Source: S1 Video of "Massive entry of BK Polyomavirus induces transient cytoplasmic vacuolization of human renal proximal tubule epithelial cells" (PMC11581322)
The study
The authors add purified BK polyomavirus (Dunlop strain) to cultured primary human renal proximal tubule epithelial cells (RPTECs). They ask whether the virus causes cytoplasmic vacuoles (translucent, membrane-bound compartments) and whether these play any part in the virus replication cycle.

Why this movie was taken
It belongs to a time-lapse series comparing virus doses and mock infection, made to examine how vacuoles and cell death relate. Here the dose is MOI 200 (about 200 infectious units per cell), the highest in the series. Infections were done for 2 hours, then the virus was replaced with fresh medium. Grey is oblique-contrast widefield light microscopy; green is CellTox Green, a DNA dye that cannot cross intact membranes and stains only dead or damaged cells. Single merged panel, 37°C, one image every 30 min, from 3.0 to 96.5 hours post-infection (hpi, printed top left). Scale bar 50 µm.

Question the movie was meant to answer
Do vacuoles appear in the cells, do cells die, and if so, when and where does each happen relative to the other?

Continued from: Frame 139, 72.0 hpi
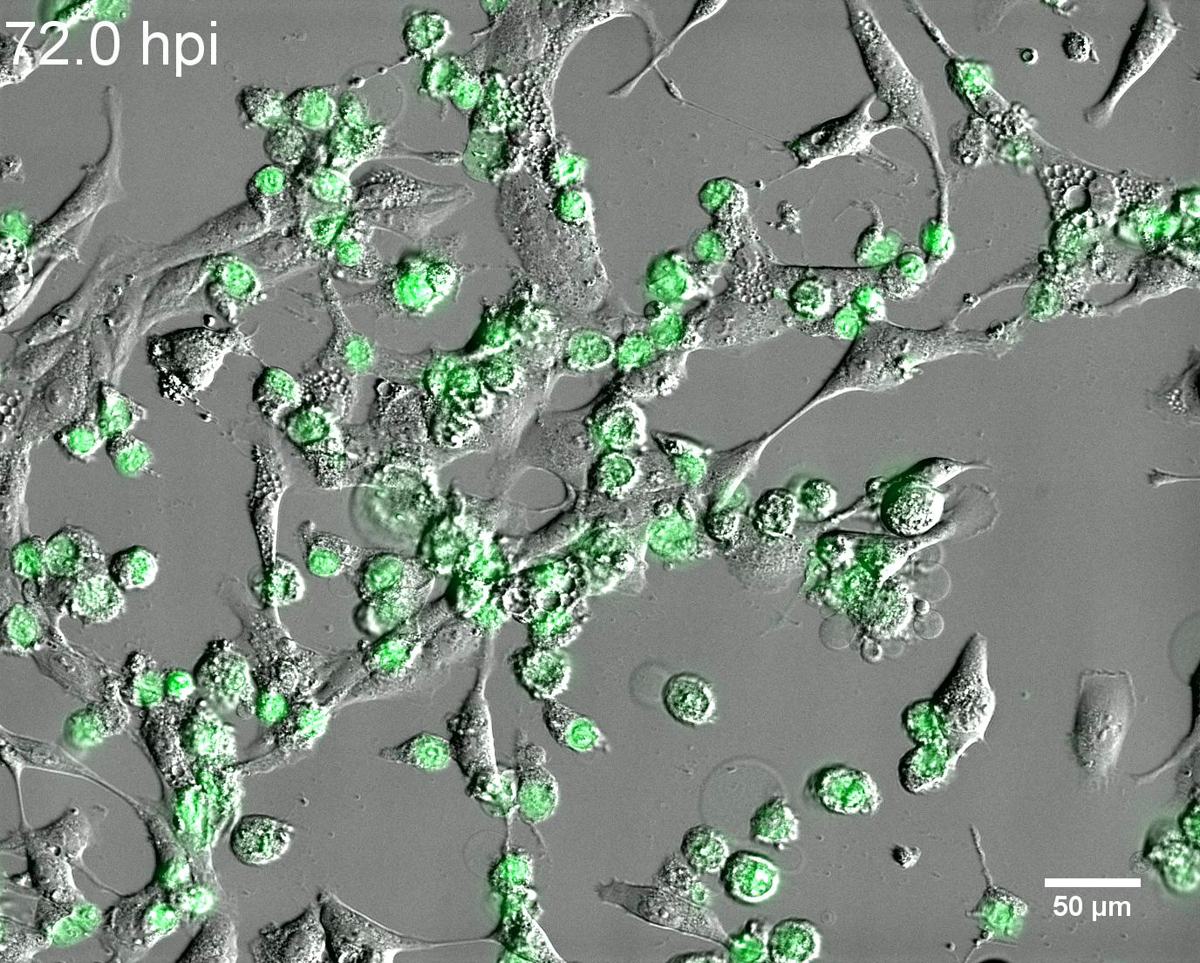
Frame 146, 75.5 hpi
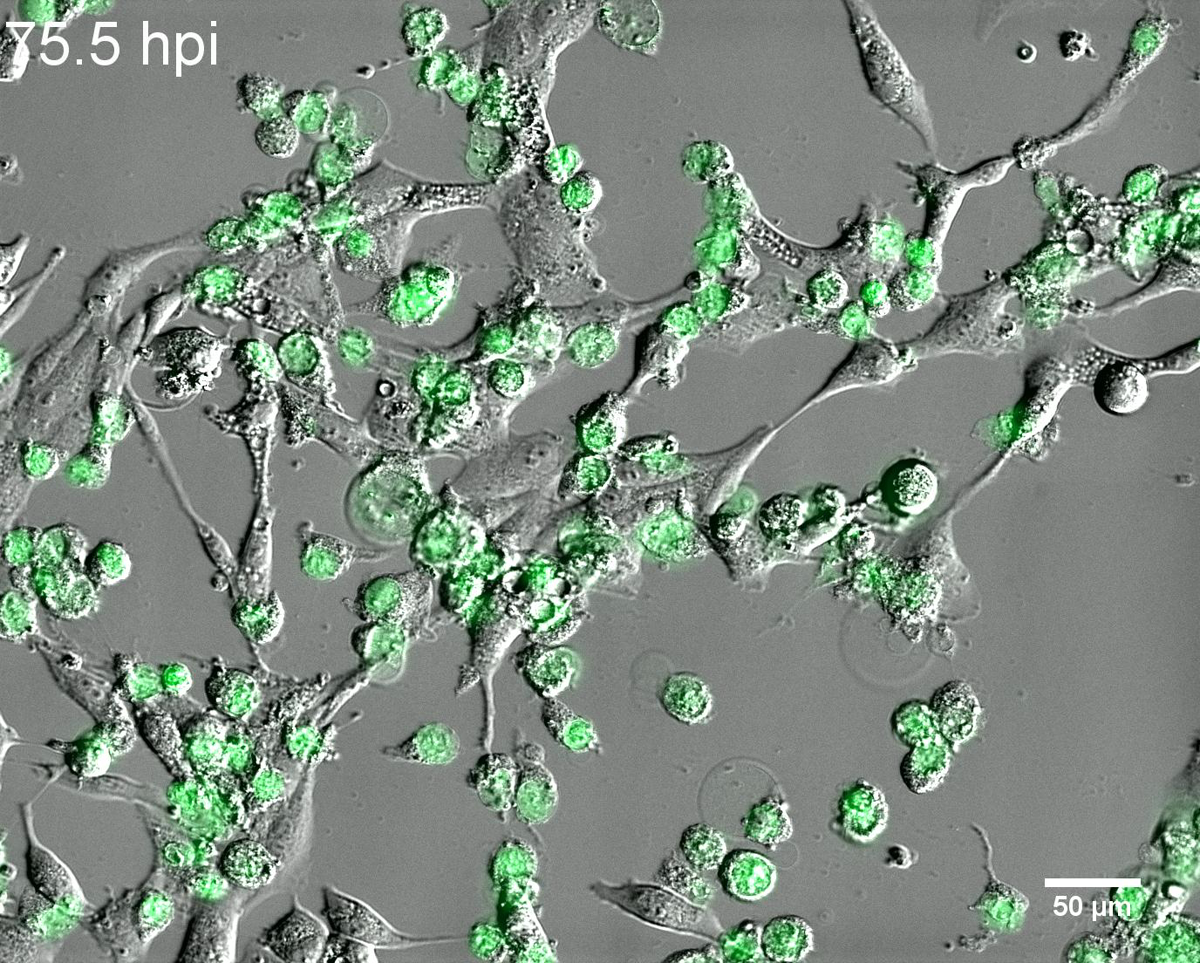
Surviving cells remain strongly motile while death continues around them at a moderate pace. The isolated cell at right crosses the cleared gap, travelling roughly 120 µm, reaches the corpse cluster by 75.0 hpi and extends a long process upward by 75.5. A second cell pulls out of that cluster behind a broad lamella and, from about 74.0, drags a CellTox-positive body with it toward a vacuolated neighbour. Its own body looks unstained, so the signal probably belongs to an adhering corpse. Living cells can therefore relocate dead material, and perhaps the virus in it.

Death can still be abrupt: the spindle cell touching two corpses at lower right is elongated and unstained at 74.5, but rounded, granular and weakly stained by 75.0.

The vacuolated cell at upper right has contracted, keeping a few large vacuoles among stained bodies, one carried onto it; its own membrane state is unclear. Other vacuolated cells, including the honeycomb cell and two with vacuoles aligned along stretched bodies, still exclude the dye.

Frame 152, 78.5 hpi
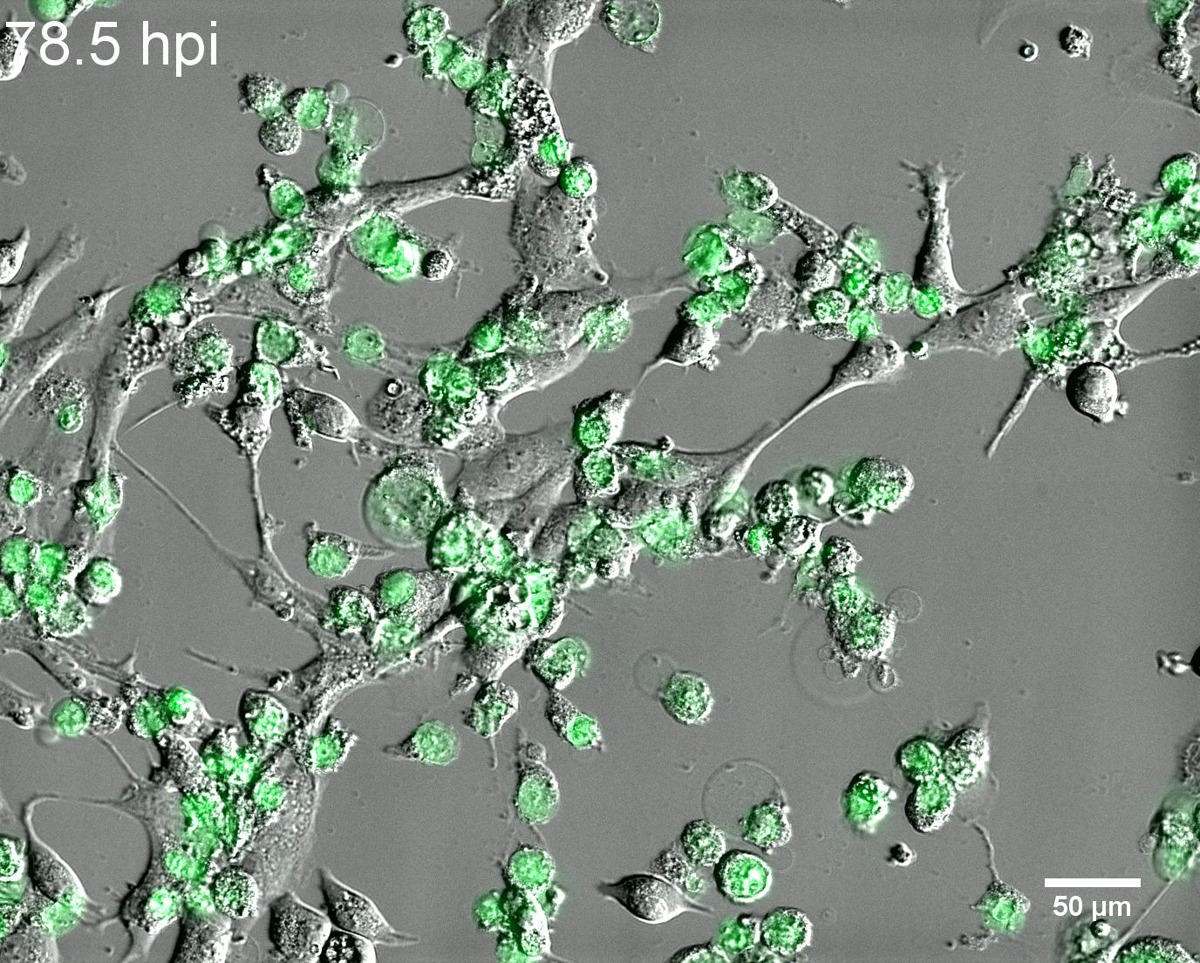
Membrane failure remains abrupt while survivors keep migrating. The isolated cell lets go of its upper neighbour by 76.0 hpi, leaves the central corpse cluster by 77.0 and reaches the three lower corpses by about 77.5, nearly 100 µm away, where it spreads against them unstained. Such contact could expose it to released virus.

A sphere beside the cluster it left stays smooth through 77.0, then is granular and CellTox-positive by 77.5. In the same half hour a flat cell to its left collapses into a blebby mass, with only a small stained spot by 78.5. The cell that dragged a corpse appears to round and stain by 76.5, next to that corpse, so its own membrane probably failed too, though overlap leaves this uncertain. The smooth sphere by the right-hand vacuolated strand begins to deform and bleb by 78.5, still unstained.

The honeycomb cell remains attached, vacuolated and unstained, so late vacuoles still do not predict imminent lysis.

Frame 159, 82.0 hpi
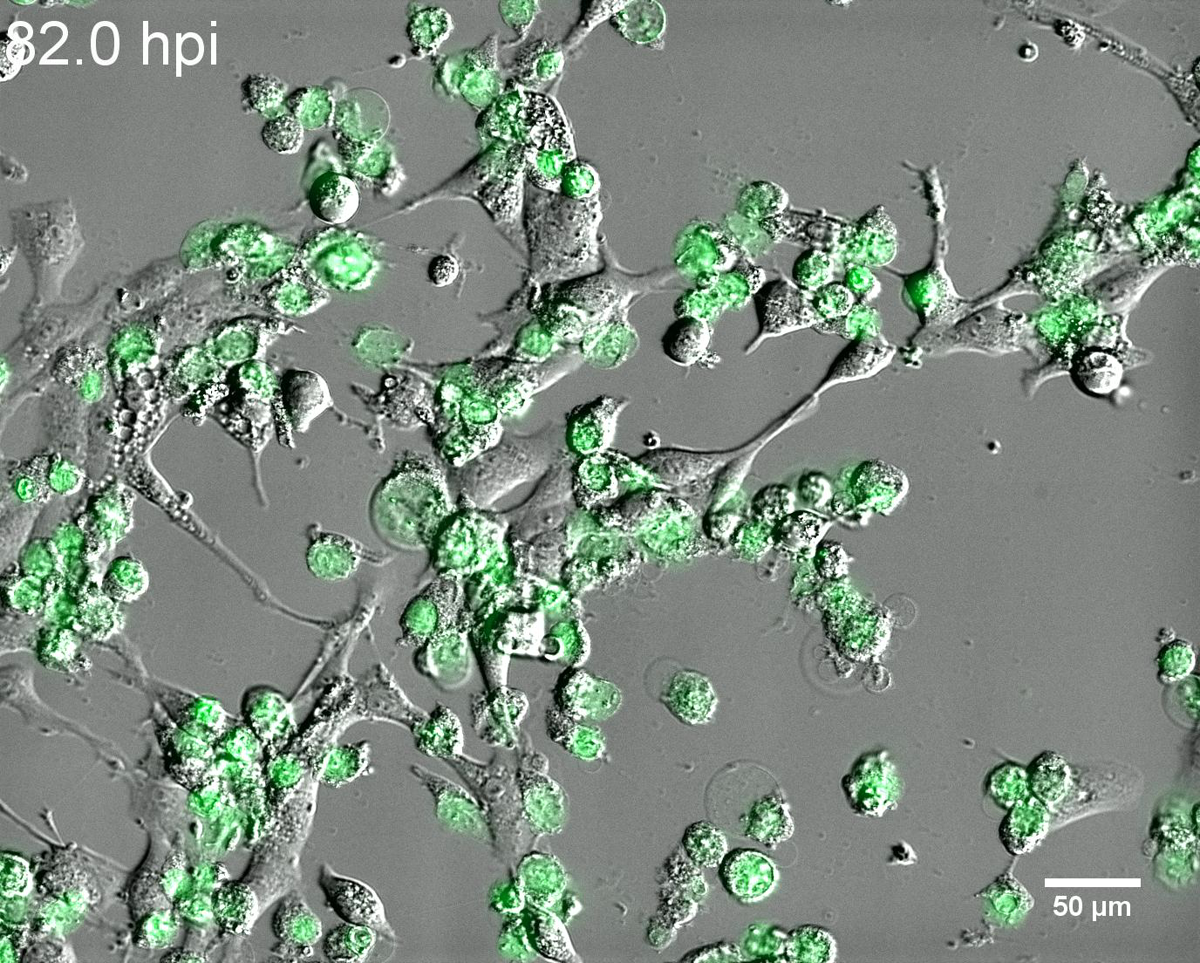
Cells are rounding faster than their membranes fail. The cell beside the left-hand cluster shortens from 78.5 hpi and is a smooth sphere by about 80.0; another, below the corpses right of centre, rounds by then too. Both exclude CellTox Green at 82.0. The sphere by the right-hand vacuolated strand is also still intact, so its earlier deformation was not imminent lysis. By contrast, the spindle cell beside the lower corpses rounds by 79.5 and is a granular, mostly unstained chain by 81.0, probably apoptotic fragmentation with membranes still sealed.

Survivors' cytoskeletons still work. One bridging cell moves its body roughly 80 µm along its own thin process between 79.0 and 81.0, toward the left-hand vacuolated cell. The isolated cell spreads a broad lamella and shifts about 50 µm with three stained corpses attached, clearer evidence that living cells relocate dead material.

That left-hand vacuolated cell is now packed with vacuoles several micrometres wide, yet unstained: late vacuolation continues in living cells.

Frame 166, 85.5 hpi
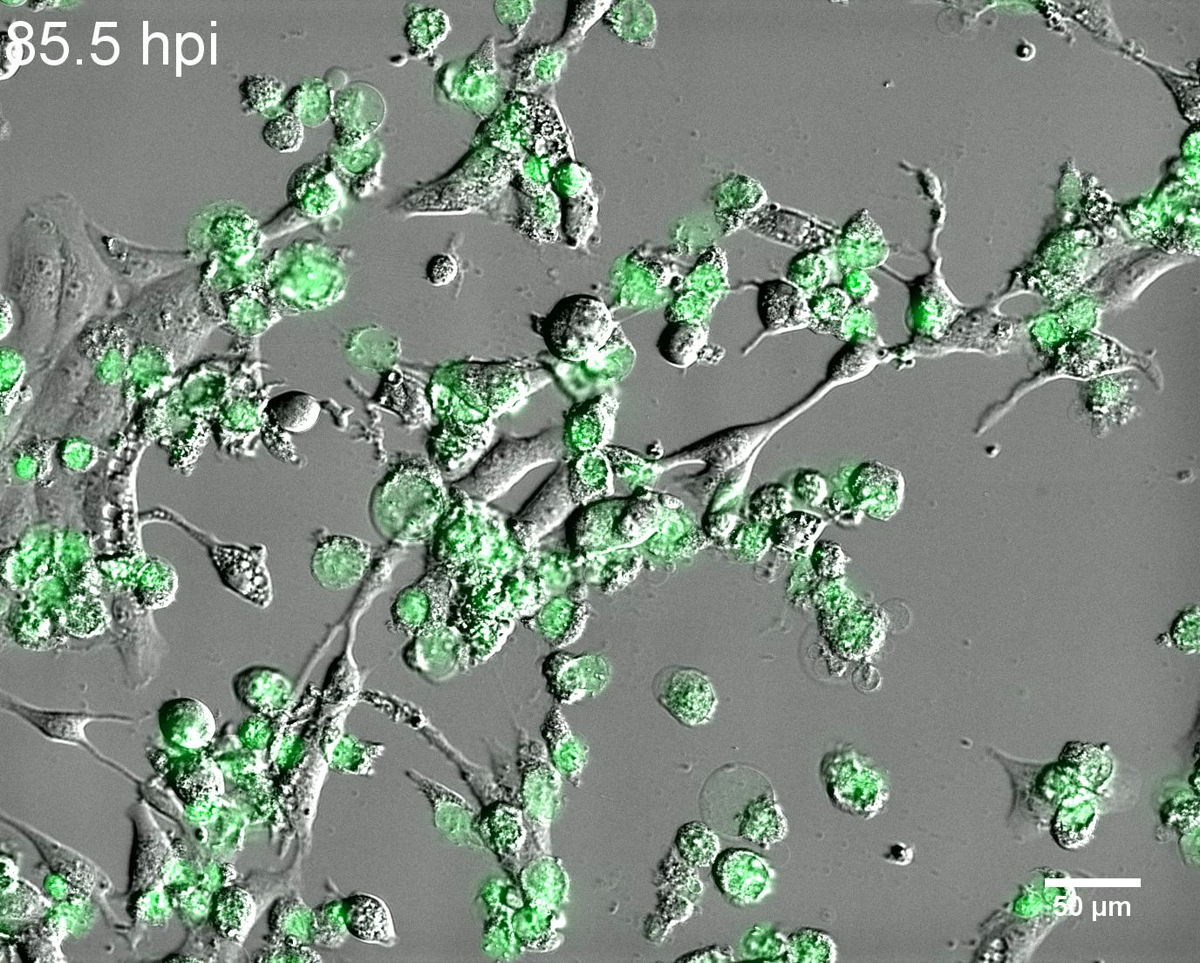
Adhesion and membrane integrity keep failing separately, while one heavily vacuolated cell still migrates. From 82.5 hpi a vacuole-packed body, probably the earlier bridging cell, moves out from the left-hand vacuolated cell, about 50 µm back along the thin process. By 85.5 its far end has let go and retracted, leaving a teardrop on a tether. It excludes CellTox Green throughout, so its cytoskeleton still works despite the vacuole load. Some vacuoles I assigned to the left-hand cell may have been in this one.

Waiting spheres have different fates. The sphere by the right-hand vacuolated strand deforms and blebs by 83.0 and is granular and stained by 84.0; an upper-left sphere stains in the same hour. The two that had rounded by about 80 hpi remain unstained after more than five hours, so rounding does not set a fixed time to lysis.

At upper centre, neighbouring flat cells lose contact: one becomes an apparently unstained, knobbly sphere by 85.5, while the other has contracted by 85.0.

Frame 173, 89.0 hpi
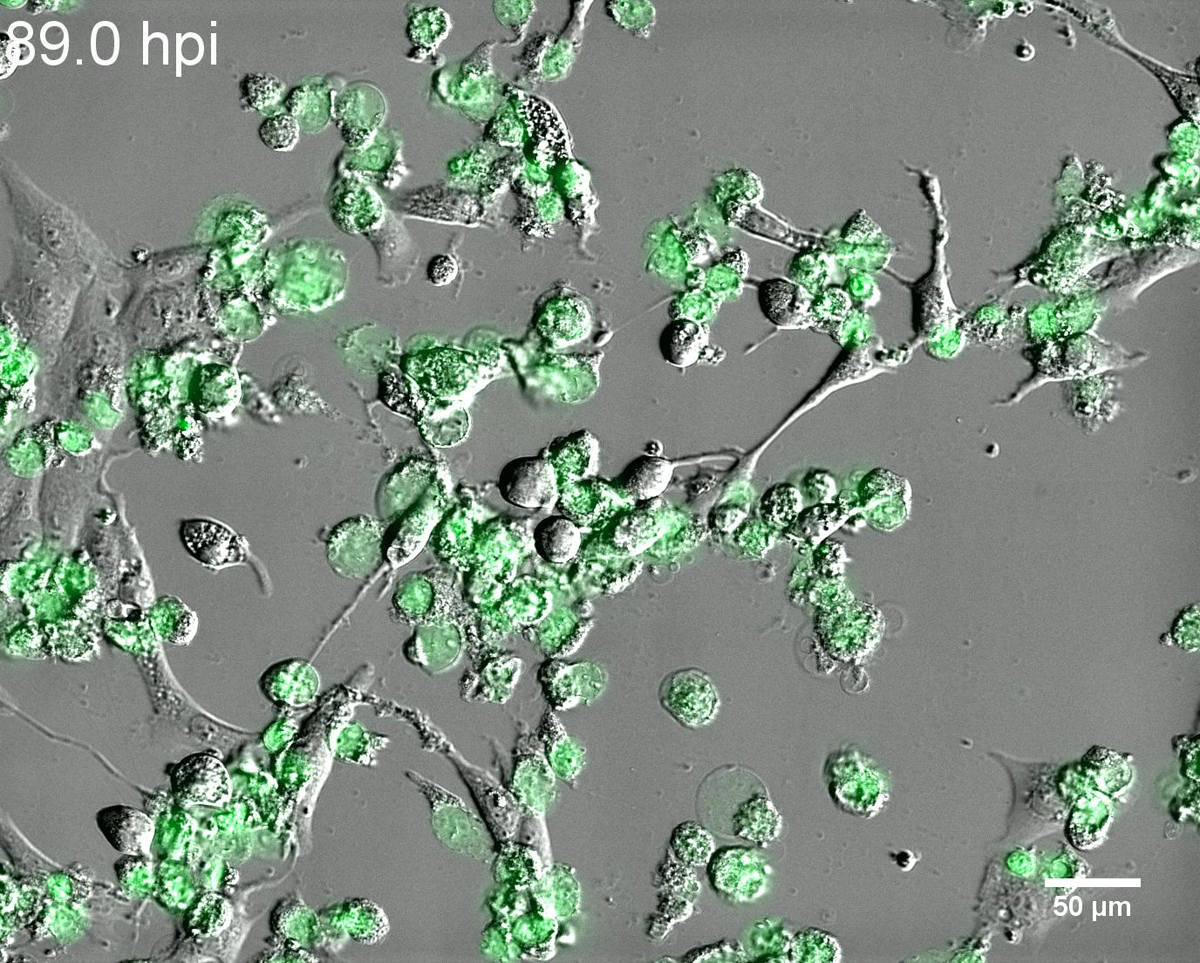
Adhesion is failing in the cells bridging the central corpse cluster, one after another. One of the two broad parallel cells becomes a smooth sphere by 87.0 hpi, the other by 89.0, and the strand to their right draws its body in as well. All three still appear to exclude CellTox Green, so rounding again comes before membrane failure.

The knobbly sphere at upper centre is still unstained at 86.0 but granular and stained by 86.5. The sphere beside the left-hand cluster, round for about six hours, blebs at 86.0 and collapses by 86.5 into granular remains with almost no CellTox signal. It may have fragmented behind sealed membranes or spilled its DNA, so the dye can undercount deaths.

Survivors still migrate: a spindle cell's body moves roughly 80 µm toward the central corpses, trailing a thin retraction fibre; its dye state is obscured there. The vacuole-packed teardrop cell releases its tether and shows a short tail on its opposite side, remaining unstained.

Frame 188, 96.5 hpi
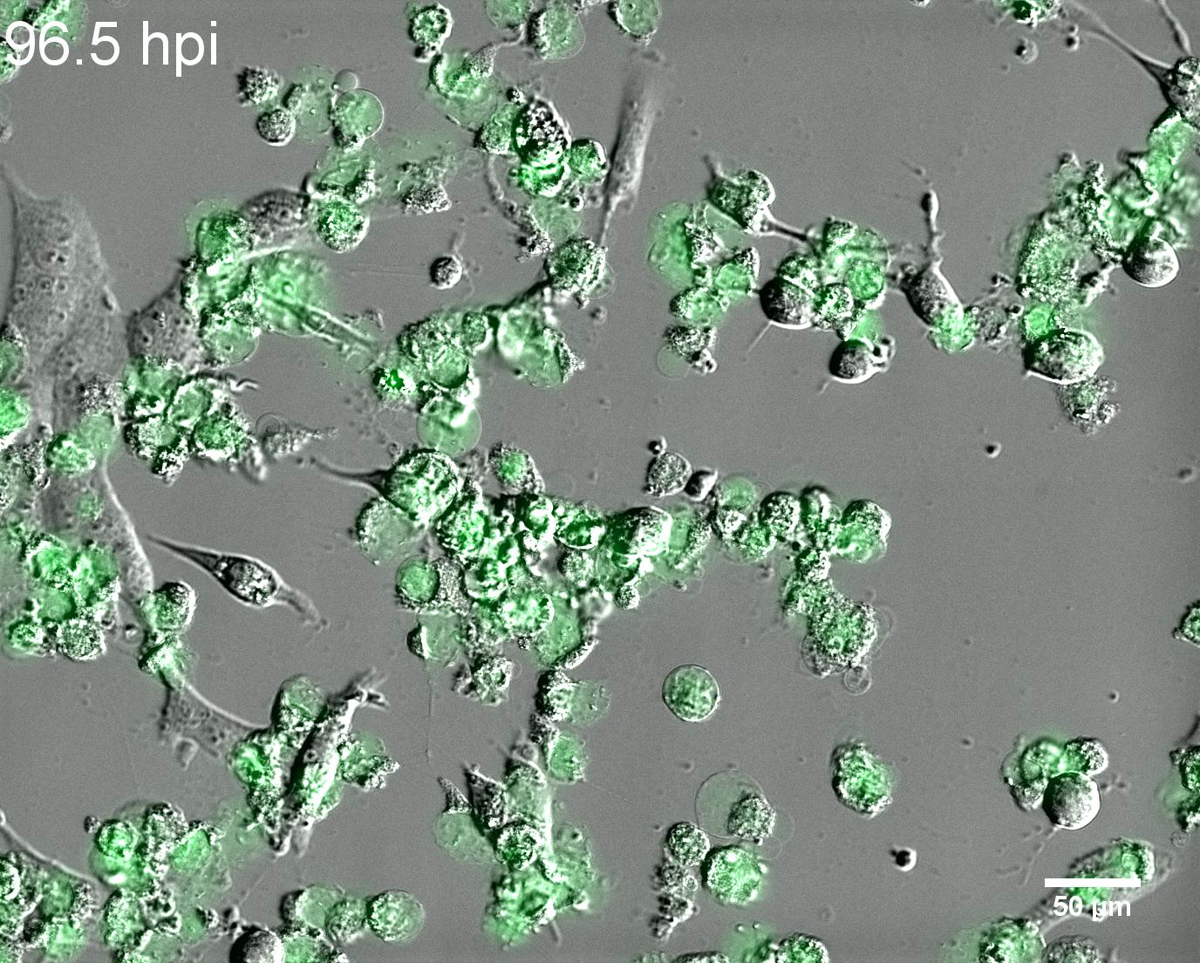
Surviving cells are still losing adhesion well before their membranes fail, and vacuole load still does not mark which die. Of the central spheres, two stay smooth and CellTox-negative to 95.0 hpi; by 96.5 granular, partly stained bodies replace them. The one nearest the bridging strand becomes a granular, mostly unstained remnant. Below the right-of-centre corpses, a sphere bubbles at its surface from 91.5 and collapses by about 95.0, so blebbing can last hours. The bridging strand draws in its body, rounding by 95.0; the flat cell at lower right is a sphere by 96.5. Both exclude the dye.

The vacuole-packed teardrop cell extends a process from its opposite pole from 93.0 and becomes an unstained bipolar spindle, its vacuoles apparently fewer. The honeycomb cell rounds up, vacuoles intact and mostly unstained. A flat cell becomes two small spheres at 91.5, with spread cells nearby by 93.0, possibly a late division.

Overall, early vacuoles precede and largely resolve before mass death; later ones coincide with it. The mock culture ends as a dense sheet with only a few stained bodies and no such vacuoles, so both waves and the killing depend on adding virus. At MOI 10 only the late wave is obvious, together with heavy death, so the early wave needs the high dose and is not required for killing.

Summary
Human proximal tubule cells are strongly endocytic, and BK polyomavirus is known from other work to use endocytosis to reach the ER and then the nucleus. At this high dose, small perinuclear compartments already present at 3 hpi enlarged into obvious vacuoles by about 11 hpi and peaked around 15 to 17 hpi. They then cleared in most cells by 39 hpi, in at least one by fusion followed by shrinkage; growth of the sheet may have diluted the rest. The cells stayed spread, motile and mostly CellTox-negative.

Death became widespread by about 47.5 hpi, when productive infection would be in its late phase. Stained bodies rose from about five to more than eighty by 60.5 hpi, fastest between about 50 and 57 hpi, with a brief lull near 68 hpi. Cells commonly detached, rounded and blebbed before their membranes failed, some ending as osmotic balloons; others stained while still attached. A second vacuolation, fine at first and coarse honeycomb in places, developed in survivors from about 48 to 51 hpi. By 96.5 hpi most of the sheet had become corpse clusters, with a few motile survivors.

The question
Vacuoles appear and cells die, and this movie answers the order clearly: an early wave of vacuoles largely resolves about a day before mass death (15, 27, 39 and 47.5 hpi), while a second wave overlaps it (51 to 96.5 hpi). In space, late vacuoles often lie in living cells beside corpses. Vacuolated cells can exclude CellTox for a day or more, and cells without large vacuoles at the time also die (51.0, 65.5 hpi), so large vacuoles are neither immediately lethal nor required at the moment of death.

The companion movies settle much of the cause. Mock cells show neither vacuole wave and never more than a few stained bodies, so both waves and the killing depend on adding virus. At MOI 10 the early wave is nearly absent, yet late vacuoles and death from about 40 hpi are strong; the early wave therefore needs the high dose and is not needed for killing. Early timing suggests entering virus, as in SV40, where high multiplicity causes a transient early vacuolation even with UV-inactivated virus (PMC4807364). Late timing suggests re-entry of released virus: BK progeny release starts at 48 to 58 hpi in polarised tubule cells (PMC10491296), and released SV40 triggers late vacuoles (PMC4807364). Neither mechanism is visible here, nor is viral replication.

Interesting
1. Rounding and membrane failure are separable. One sphere excluded the dye for nearly six hours (59.0 to 64.5 hpi), then stained within 30 min; another cell respread (55 to 57 hpi). Adhesion loss may therefore be a reversible stage before death. Confidence: high for the separation, moderate for reversibility. Test: image caspase, ATP and mitotic reporters, with caspase or necroptosis inhibitors.

2. Living cells appear to drag corpses. A migrating cell shifted about 50 µm with three stained bodies attached (78.5 to 82.0 hpi), which could spread virus locally. Confidence: fairly high for transport, low for spread. Test: label corpses and capsids, then track infection in recipient cells.

3. Some collapsed cells barely stain (86.5, 96.5 hpi). They may have fragmented behind sealed membranes or spilled their DNA, so CellTox could undercount deaths. Confidence: moderate. Test: add a live nuclear label and annexin V, and measure LDH release.

